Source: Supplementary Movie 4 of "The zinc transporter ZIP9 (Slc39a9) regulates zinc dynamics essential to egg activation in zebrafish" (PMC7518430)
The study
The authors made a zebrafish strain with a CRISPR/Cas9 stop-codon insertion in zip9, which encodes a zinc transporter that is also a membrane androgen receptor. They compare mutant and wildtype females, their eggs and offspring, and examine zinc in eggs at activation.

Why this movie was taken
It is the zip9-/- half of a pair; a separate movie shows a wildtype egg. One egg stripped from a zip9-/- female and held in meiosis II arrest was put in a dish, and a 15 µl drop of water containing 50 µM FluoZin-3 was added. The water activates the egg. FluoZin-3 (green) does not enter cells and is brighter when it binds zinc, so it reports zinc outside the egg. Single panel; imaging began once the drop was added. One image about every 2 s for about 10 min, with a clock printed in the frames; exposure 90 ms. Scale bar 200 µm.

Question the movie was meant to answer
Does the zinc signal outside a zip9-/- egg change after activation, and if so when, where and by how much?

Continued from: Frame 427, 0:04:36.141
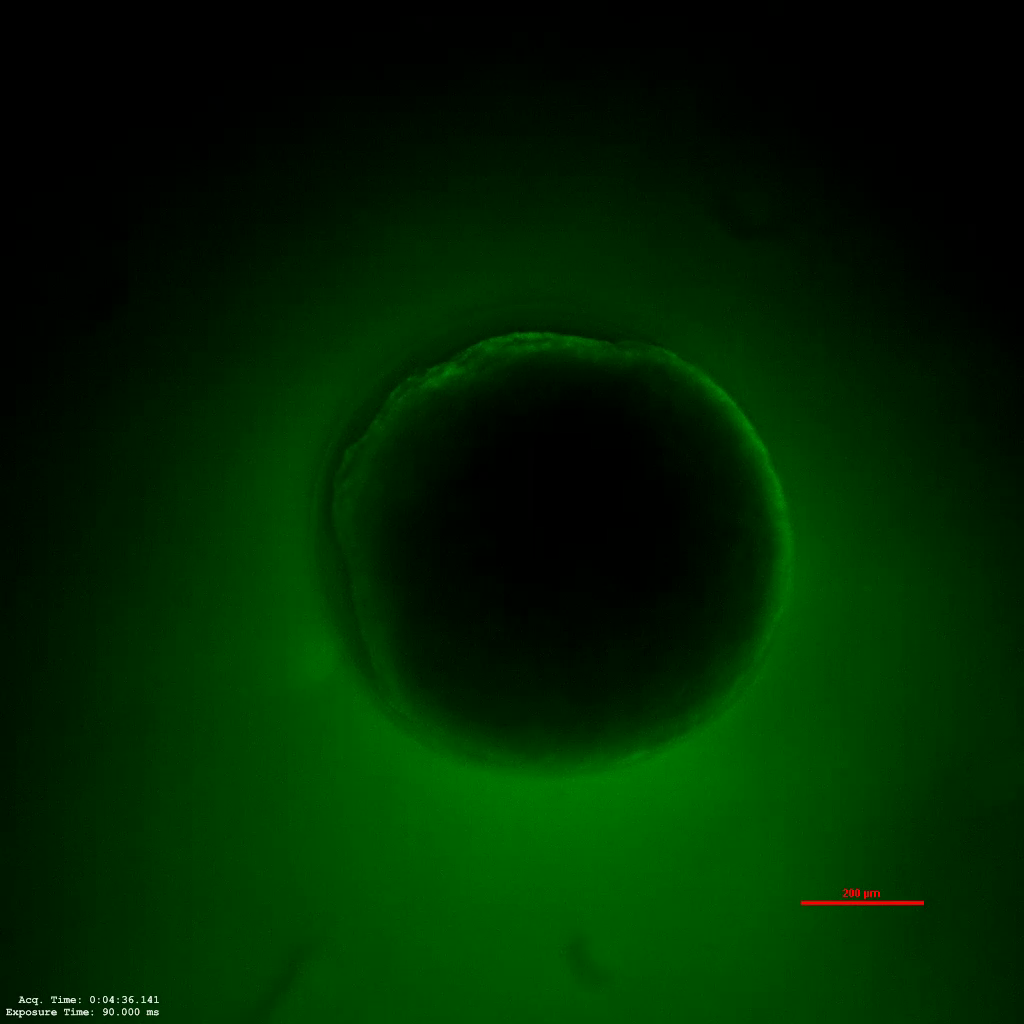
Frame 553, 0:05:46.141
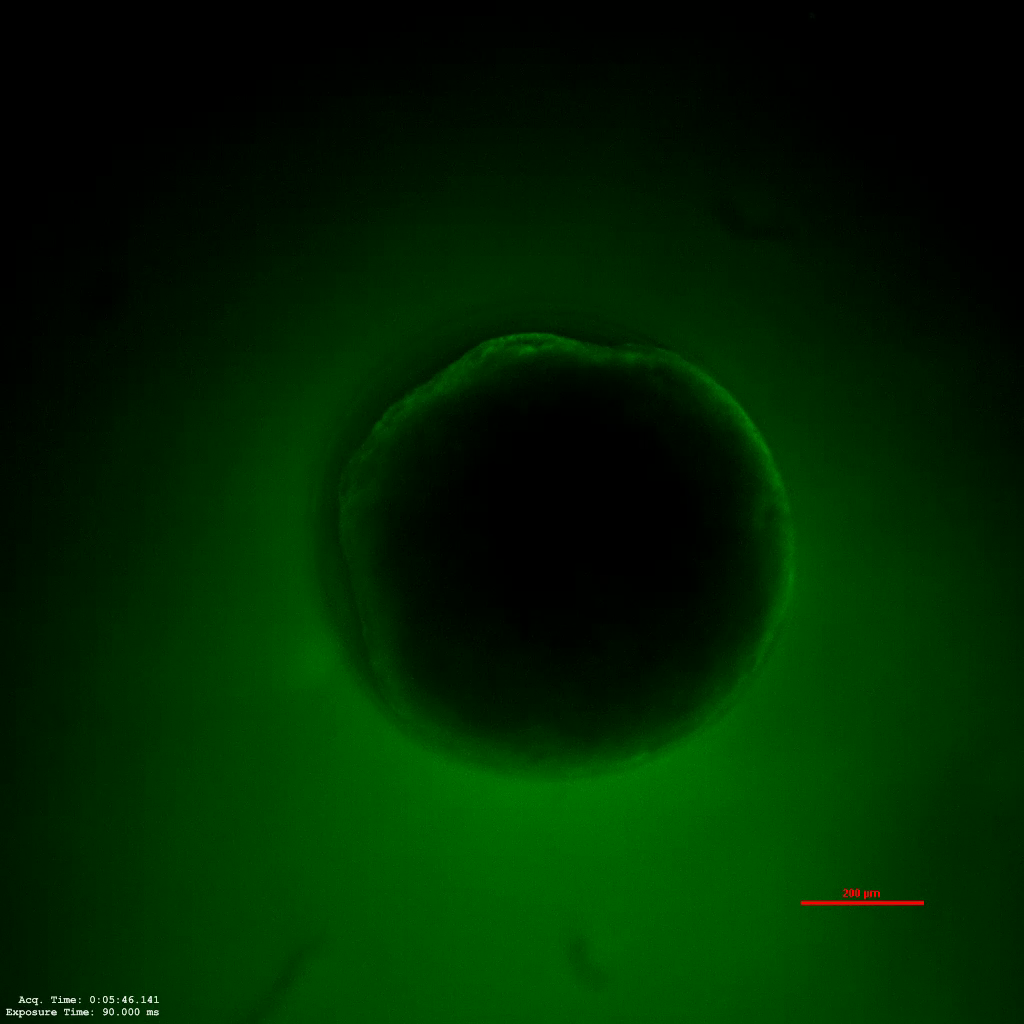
The mutant egg changes shape abruptly inside a chorion that stays still. Around 4:40 to 4:50, within a few images, the surface along the first-wrinkled arc snaps inward by about 8 to 10 µm and the old notch disappears into a nearly straight slope; at almost the same moment a small indentation appears on the formerly smooth side and then persists. So sudden a change at two separated places suggests that the egg slipped slightly or lost an attachment to its chorion, or that stored cortical tension was released; it is too quick for steady contraction alone. The arc then retreats more slowly, for a total of about 15 µm, while the dent beside the bulge deepens. Cortical actomyosin probably drives the slow part, perhaps with early ooplasmic streaming.

The perivitelline gap over the arc is now about 50 µm deep, entirely because the cell withdraws. It is 10 to 20 per cent dimmer than the fluid just outside the chorion, whereas until about 2:36 the two were nearly equal. Dye may therefore have entered earlier, with zinc now low or bound there, although out-of-focus light makes this uncertain. FluoZin-3 in the halo slips a few per cent below its plateau and the rim dims further, so remodelling still brings no detectable zinc pulse.

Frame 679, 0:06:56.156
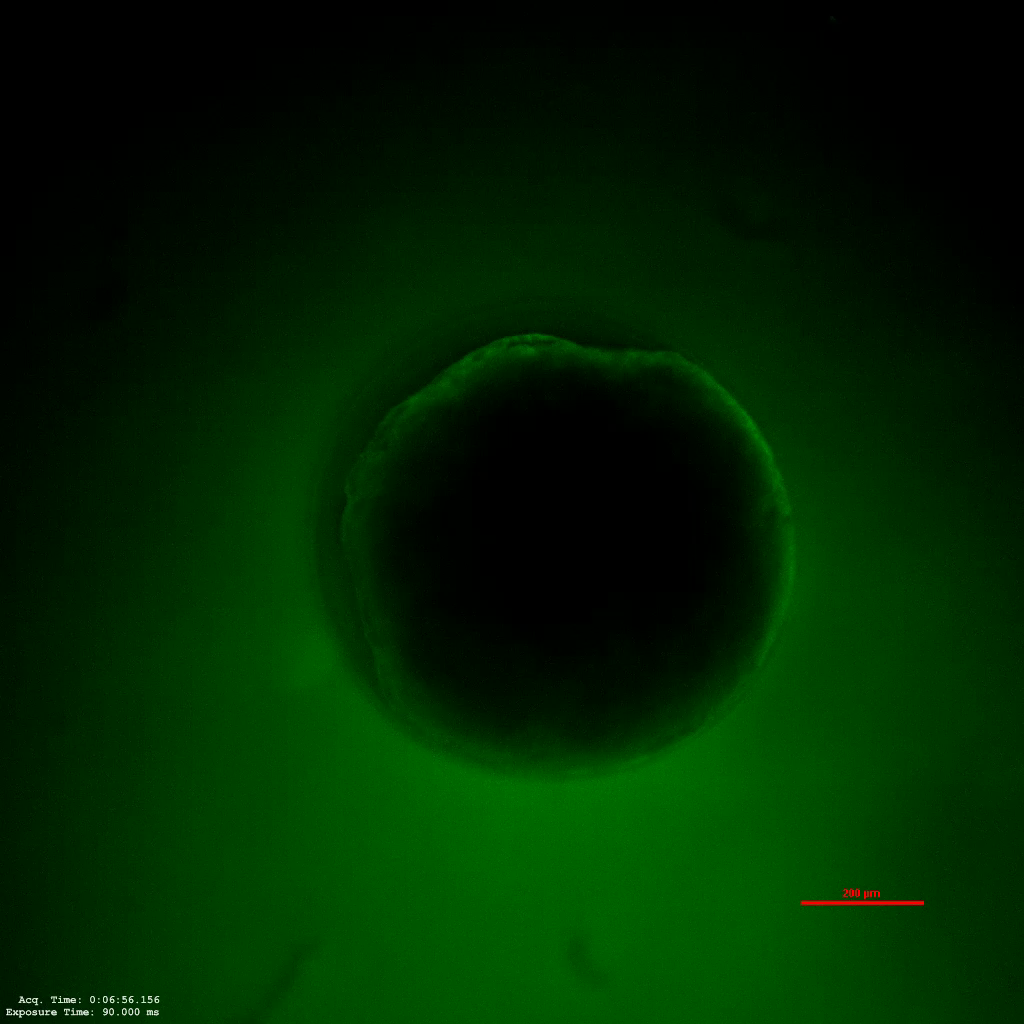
The mutant egg keeps deforming its surface in place, most likely by local cortical contraction. Over these 70 seconds the dent beside the bulge widens into a flatter-floored shelf with a sharper shoulder at its far end, while its floor sinks by about 5 µm. The small indentation on the formerly smooth side becomes a distinct step. The folds stay at nearly the same positions as they change, so a continuing roll of the egg is unlikely. The lower edge on that side turns smoother and blurrier, which could mean relaxing folds or a slight tilt out of focus.

The darker band outside the cell becomes clearer along the retracting flank and over the bulge and dent. The chorion there holds its position while the egg surface withdraws by another 5 to 8 µm, so the perivitelline space deepens by loss of cell contour rather than by further swelling. The egg still does not raise a broad, even chorion.

FluoZin-3 shows no pulse in the halo, and the band stays about 15 per cent dimmer than the fluid just outside, so almost seven minutes in there is no sign of late zinc release, though poor dye entry could still hide zinc there.

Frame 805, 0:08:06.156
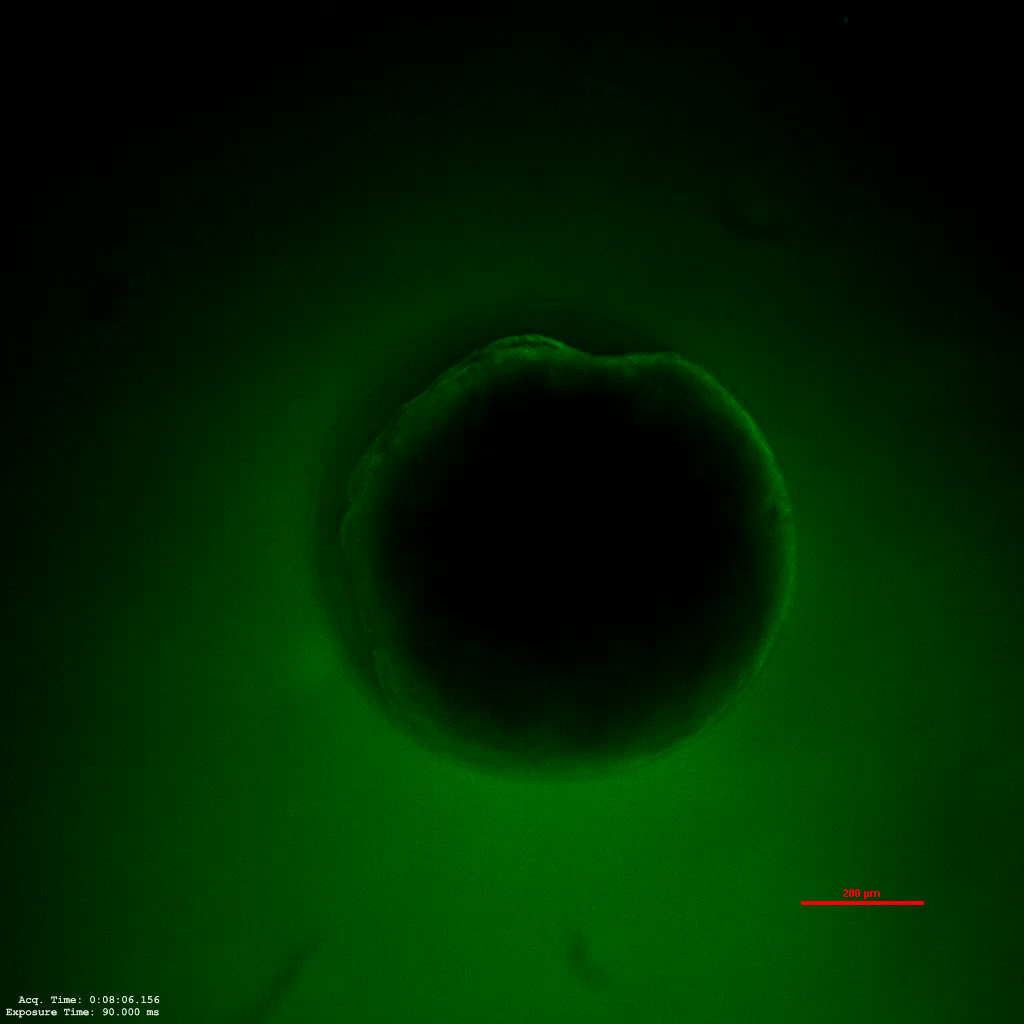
The mutant egg is still contracting parts of its cortex eight minutes after wetting, without a broad, even lift of the chorion. The dent beside the bulge narrows and deepens by about 10 µm, carrying on the inward retreat at this place rather than reversing it. The flank next to the bulge becomes more scalloped, while the step on the formerly smooth side softens. The overall outline hardly grows. Sustained local actomyosin tension probably drives these slow changes, though uneven osmotic stress in a weakly activated or deteriorating egg could also fold the surface.

The darker band outside the retracting flank, bulge and dent persists, so any fluid space there still shows little zinc-bound dye. The FluoZin-3 halo dims slightly, with no new rim or local pulse. That argues against substantial ongoing zinc release and fits dilution or bleaching, though a weak efflux could go undetected.

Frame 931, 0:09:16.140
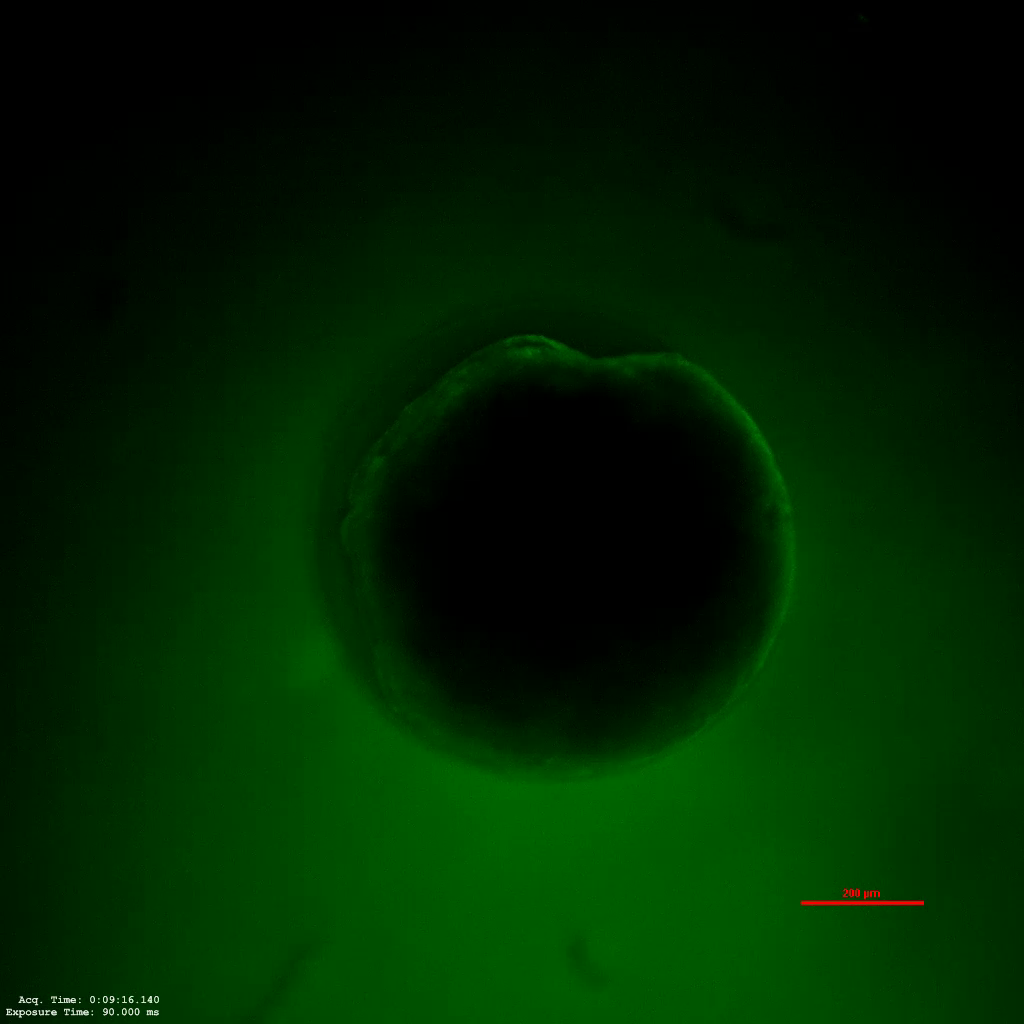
The mutant egg is nearly holding its shape nine minutes after wetting, with only slow local cortical adjustment and no broad chorion lifting. The dent beside the bulge narrows from a rounded trough into a sharper notch, while the scalloped flank smooths except for one fold that becomes slightly more distinct. The step on the opposite side softens further, and the egg's diameter does not measurably change. Residual actomyosin tension probably keeps shifting these folds, but passive creasing of an egg that activated weakly or is deteriorating would look similar.

FluoZin-3 dims a little further in the halo and along the rim, and the darker band outside the retracting flank persists, so this egg shows no late zinc pulse. Its only candidate for zinc release remains the gradual rise in the first few minutes, which dye mixing could also explain. This movie alone cannot say how much of that, if any, was zinc from the egg, or whether losing ZIP9 reduced it; the wildtype egg is needed for comparison.

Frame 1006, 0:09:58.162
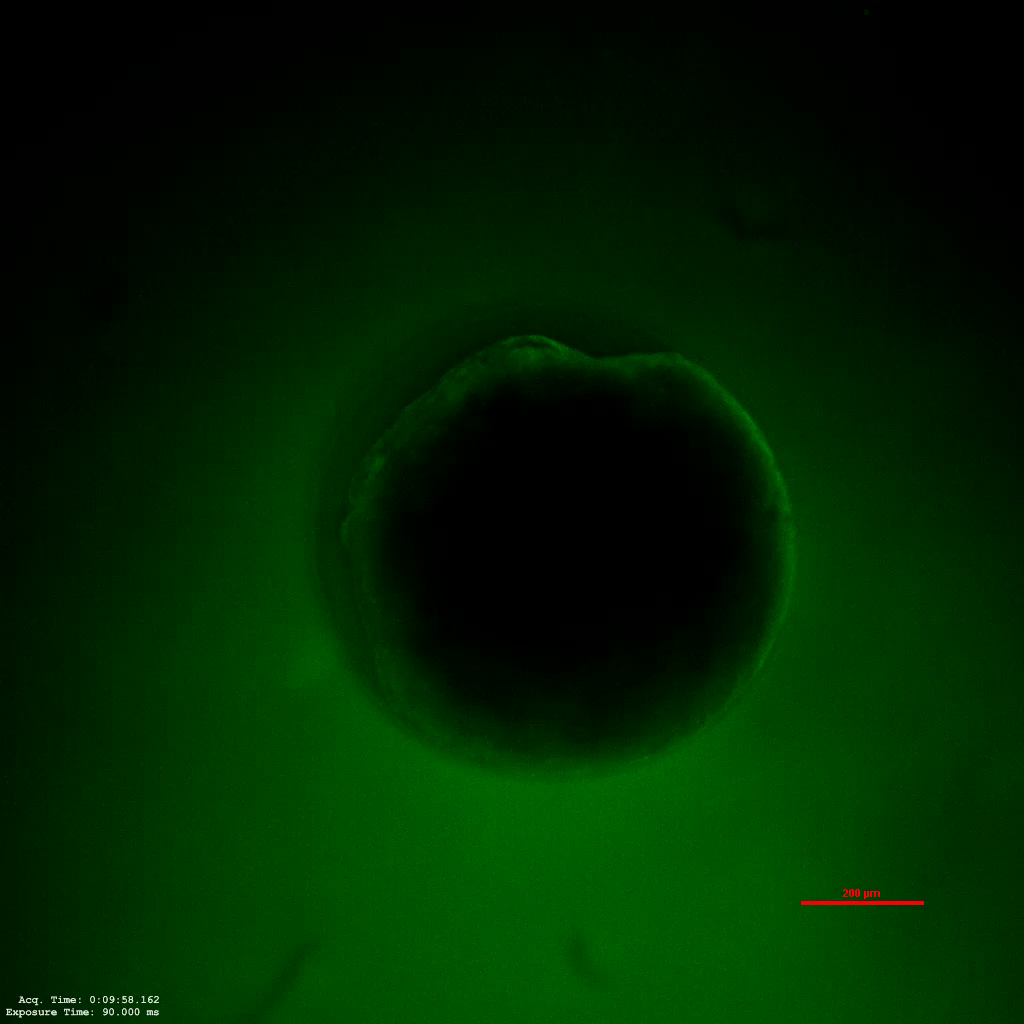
The mutant egg has almost stopped changing ten minutes after wetting, and it ends the recording with a one-sided perivitelline space instead of a broad, even one. Over the first-wrinkled arc, the dent and the flank, the gap between cell and chorion is about 50 to 75 µm, while on the opposite side it is only a thin cleft. The notch beside the bulge holds its depth to within a couple of micrometres, the fold on the scalloped flank becomes less distinct, and the outline keeps its size. The cortex is probably settling as its tension evens out, though a small focus drift could also soften these folds.

Zinc outside the egg shows no late change: the FluoZin-3 halo and rim stay near their previous level, and the band outside the retracting flank remains darker than the fluid beyond it. The dark interior gives no sign of dye entering, so the egg surface has probably stayed intact despite its creasing, although opaque yolk could hide a small leak. Any zinc efflux from this egg was therefore early and gradual, or too weak to separate from dye mixing.

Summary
A zebrafish egg activates in water: calcium rises, cortical granules empty beneath the membrane, and fluid lifts the chorion. Zebrafish eggs are known to release zinc on hydration (six of seven eggs in PMC7423145). The recording tests whether an egg made without ZIP9 does so too. At 0:00 FluoZin-3 gives a dim rim with no clear perivitelline gap. The halo about 0.1 mm from the egg makes half its gain by 0:45 and 90 per cent by about 2:12, peaks between 3:26 and 4:15, then loses about 14 per cent by the end. The rim peaks by about 3:30 at the latest, then dims. No flash or wave appears.

The cortex also reacts. One arc wrinkles by 0:34, and a gap, probably perivitelline, opens by 1:00. The chorion over that arc rises about 40 µm by 3:26, and a thin gap opens on the opposite side between 3:26 and 4:36. The chorion widens by roughly 9 per cent, nearly all within five minutes. After that the gap deepens only because the cell surface withdraws, including an abrupt inward snap near 4:45. Activation was probably partial and one-sided. The dark interior suggests that dye stayed out.

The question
Partly answered. The signal outside this egg does rise. When: mostly in the first two minutes. Where: nearly evenly around the egg, on top of a bath already brighter on one side. How much: the halo goes from about 19 to 70 display units, but the display clips its dark end, so the ratio is not a zinc ratio. Fluid about 0.3 mm away lags, reaching half its gain near 1:41 and peaking around 6:30. This outward delay favours a source around the egg over bulk mixing, but ovarian zinc carried on the egg could give it too.

In the wildtype movie a bright crescent is already spreading over one pole at 0:14 and later saturates; its best sector gains three to six times the median, against at most 1.4 times here. Its chorion also lifts much farther. The authors nevertheless describe this mutant movie as a representative increase in extracellular zinc. Display settings may differ, the wildtype chorion was already lifted at its first frame, and each is one egg, so whether ZIP9 loss weakens release needs matched imaging and replicates.

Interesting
First, the mutant signal lacks the wildtype's polar crescent. Zinc release may be weak and diffuse, the releasing pole may face out of view, or this egg may have activated poorly. The absence of a crescent is clear; its cause is uncertain. Imaging calcium and zinc together in several mutant and wildtype eggs, with the animal pole marked, would test this.

Second, the gap under the chorion matches the outside fluid until about 2:36, then becomes 10 to 20 per cent dimmer, while faint light over the egg's face peaks near 2:06 and almost vanishes. Water may dilute zinc there, granule contents may bind it, or out-of-focus light may mislead. The dimming is clear; its cause is not. A zinc-insensitive dye of similar size, then added zinc, would distinguish these.

Third, near 4:45 the arc snaps inward within a few images as a small indentation appears opposite, and the neighbouring dent keeps deepening until about 9:00. A slip or lost attachment inside the chorion may explain the snap, and cortical contraction the slow part. I am sure of the timing and moderately sure of contraction. Actin or myosin inhibitors and live actin imaging would test it.

